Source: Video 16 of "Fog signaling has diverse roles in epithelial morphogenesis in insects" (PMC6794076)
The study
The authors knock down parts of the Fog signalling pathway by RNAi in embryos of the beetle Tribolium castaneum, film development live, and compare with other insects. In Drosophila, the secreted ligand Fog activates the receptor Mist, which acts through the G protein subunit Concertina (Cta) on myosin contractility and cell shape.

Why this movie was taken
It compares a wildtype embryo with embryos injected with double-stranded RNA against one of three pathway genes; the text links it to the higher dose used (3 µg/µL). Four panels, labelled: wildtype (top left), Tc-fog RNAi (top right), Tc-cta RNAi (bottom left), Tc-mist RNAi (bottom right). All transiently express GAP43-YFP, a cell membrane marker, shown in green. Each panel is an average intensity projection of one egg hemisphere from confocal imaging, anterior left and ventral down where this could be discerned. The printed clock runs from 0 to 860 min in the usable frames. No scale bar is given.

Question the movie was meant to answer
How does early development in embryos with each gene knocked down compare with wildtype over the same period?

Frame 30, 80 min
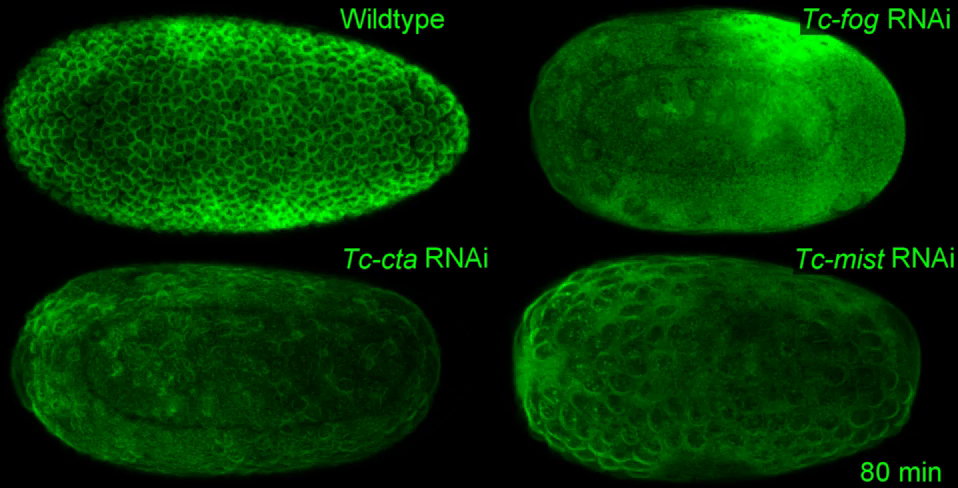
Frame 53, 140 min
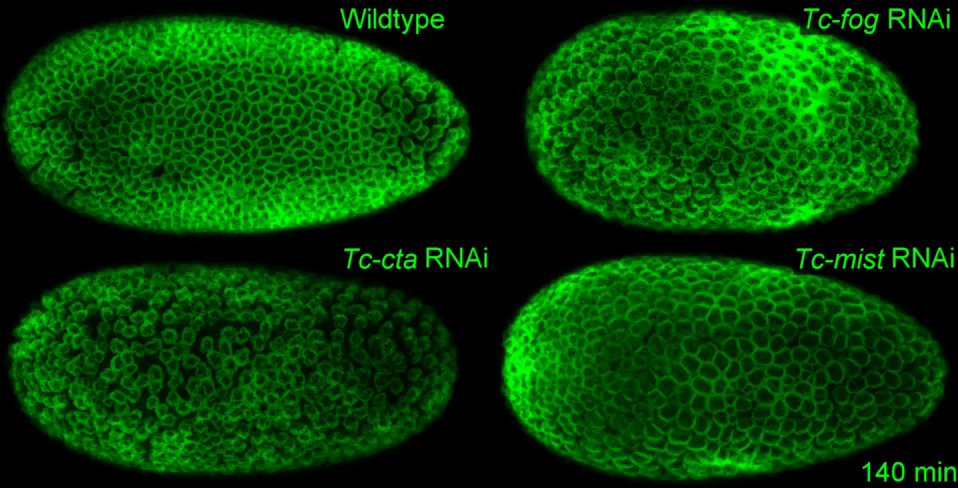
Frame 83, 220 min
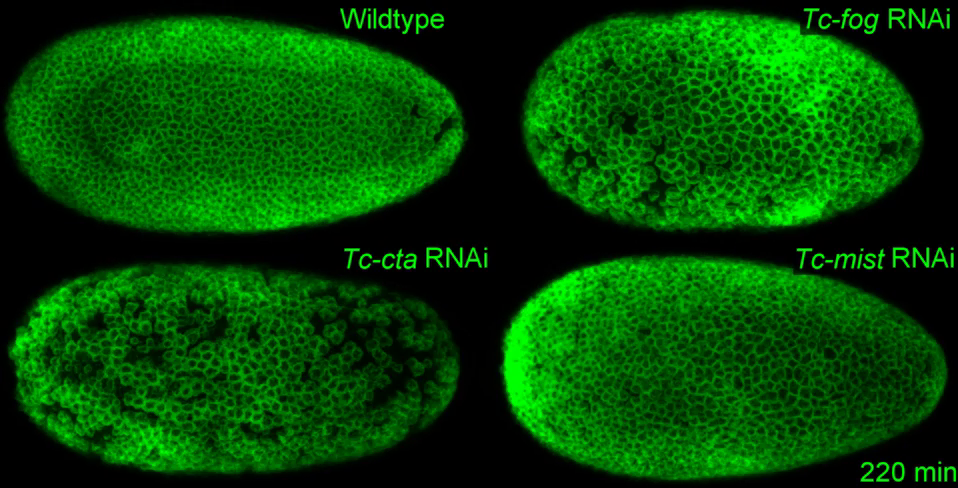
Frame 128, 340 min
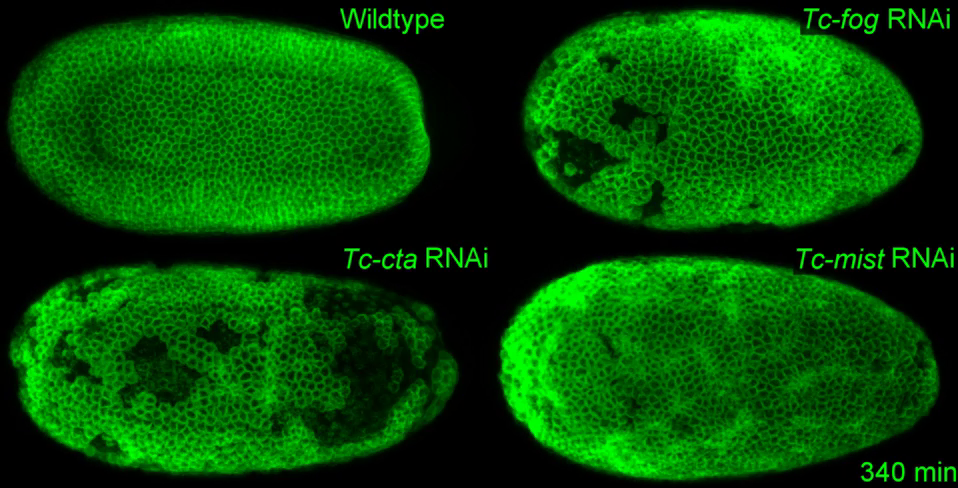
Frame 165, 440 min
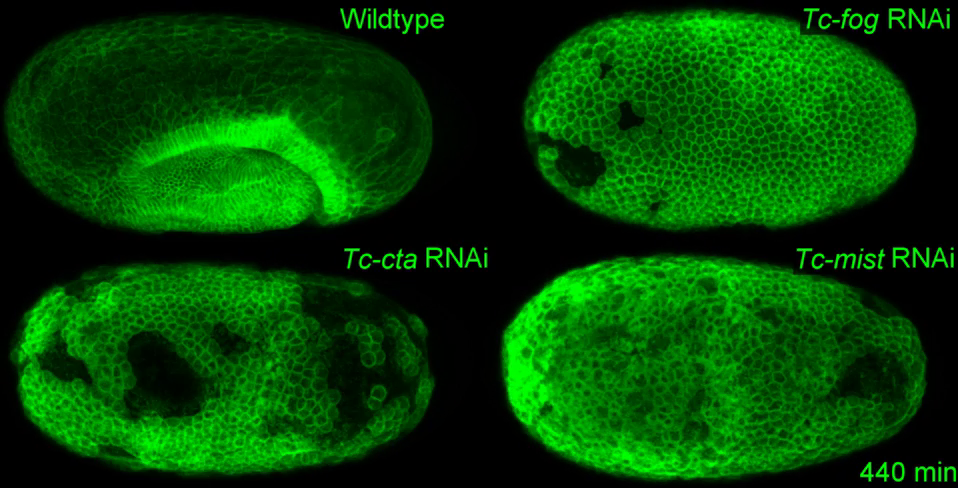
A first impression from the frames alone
The posterior pole is a normal weak point that wildtype seals, Tc-fog seals late and Tc-mist fails to seal. Frames: wildtype has loose, rounded units and gaps at the posterior pole from 100 min, then a small cleft that closes by 320. Tc-fog has a polar gap at 220 to 340 that is closed by about 380. Tc-mist has a small polar gap from 240, and its large posterior hole later opens in this region. Inference: part of the knockdown phenotype may be failure to heal a discontinuity every embryo makes, not a new lesion.

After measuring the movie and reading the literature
Posterior gaps often heal; one hole starts elsewhere
Gaps near the rear pole close or largely shrink in the one wildtype, one Tc-fog and one Tc-mist beetle egg shown, and the later large hole in that Tc-mist egg first opens about 7 cells away; the source paper already reports that such gaps heal and suggests Fog signalling helps.

The limits come first: each panel is one egg seen from the side, no end-on view of these eggs exists, and no uninjected early blastoderm could be checked. So 'every embryo makes a polar gap' is untested.

As the beetle blastoderm forms, its cells are at first rounded and loosely joined. In the wildtype egg, gaps between them cover the posterior at 100-140 min and condense into a polar cleft, largest at 260 min and gone from view by 320. The Tc-fog egg has a larger polar gap that is gone by 380. The Tc-mist egg has two polar gaps from 240 min. These are real features spanning many distinct time points; held frames and saturation do not explain them.

Two parts of the first account fail in this movie. Tc-mist gaps do shrink, from 649 px at 280 min to 29 at 340, though remnants stay and may measure 108 px at 360. The large posterior hole starts elsewhere: tissue intact at 320 min opens at 340-360, about seven cells anterior to the old upper gap, with cells between. That is 1 of 1 egg. Second, 'Tc-fog seals late' reflects the clock. Cell density steps up at 160 min in wildtype and 300 in Tc-fog; if that step is division 13, Tc-fog closes sooner after it than wildtype. The Tc-mist step is too noisy to use, and wildtype closure coincides with the pole turning out of view.

Other eggs are mixed, and partly favour the first reader. In Video 17, judged by eye, posterior gaps close in 3 of 12 knockdown eggs and persist or enlarge in 9. In fog r2 the gap becomes the later hole; in fog r4 it closes and fresh holes open. In Video 15 a low-dose fog egg keeps its gaps and still makes a germband. The main cta egg never closes. So persistence often accompanies breakdown, but single eggs show it is neither required nor enough. A clear wildtype gap appears in 1 of 8 wildtype eggs, the other 7 being filmed later.

The central idea is in the paper. Figure 10A marks a control hole that 'later closes', and the Discussion says transitory holes occur in wildtype and that Fog may prevent or heal fractures. Injection may contribute, though control defects are 10% against 40-70%.

Verdict: a real feature, already published with the same interpretation. The small addition is where one Tc-mist hole begins. Why gaps close, and why the sheet tears, is untested.

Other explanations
1) First reader's version: the late hole is the unsealed polar gap. For: true by eye in fog r2 of Video 17; 9 of 12 gaps persist there; Tc-mist remnants remain, and may rise to 108 px at 360. Against: in the main Tc-mist egg the hole starts about 7 cells away in tissue intact at 320. About 20% for this egg; probably right for some other eggs.
2) Injection or handling damage: every GAP43-YFP egg was injected. For: no early uninjected egg could be checked. Against: authors find defects in 10% of controls versus 40-70% of knockdowns, and gaps are scattered between many cells. About 20% as a contributor.
3) The wildtype cleft is the forming primitive pit or germ-cell exit. For: pole flattens as the cleft vanishes; germ cells leave there. Against: it derives from gaps open at 140-180 min, and the authors call it a hole. About 10%.
4) Focus or projection effect. Against: sharp edges over many time points. Below 5%.

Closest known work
Nearest: PMC6794076, the source, opened: same wildtype hole, same closing, same heal-or-prevent idea. What is left as new is small: a gap time course and the start position of one Tc-mist hole. PMC6047830, opened by keyword passages only: Tribolium live imaging with GAP43-YFP; the returned passages do not mention blastoderm gaps. van der Zee et al. 2015 (Innexin-based junctions in Tribolium cellularization) is cited by the source; not found in search, not read. Four searches gave nothing closer.

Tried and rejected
A first gap detector over whole panels was swamped by curvature shading and, in wildtype, label text; replaced by a polar region with a local-median threshold, whose wildtype values after 340 min reflect folding and shading and were discarded. Correlation of main panels with Video 17 did not prove reuse: cta r4 looks like the main cta egg (0.745) but the runner-up scores 0.736. Held frames and saturation were checked and do not explain the gaps. A claim that closure is driven by division was dropped: the Tc-mist timing does not support it. A claim that Tc-mist closes as fast as wildtype from division 13 was dropped, because its density step is noisy and remnants persist. Occurrence in uninjected early blastoderms could not be tested with the movies opened.

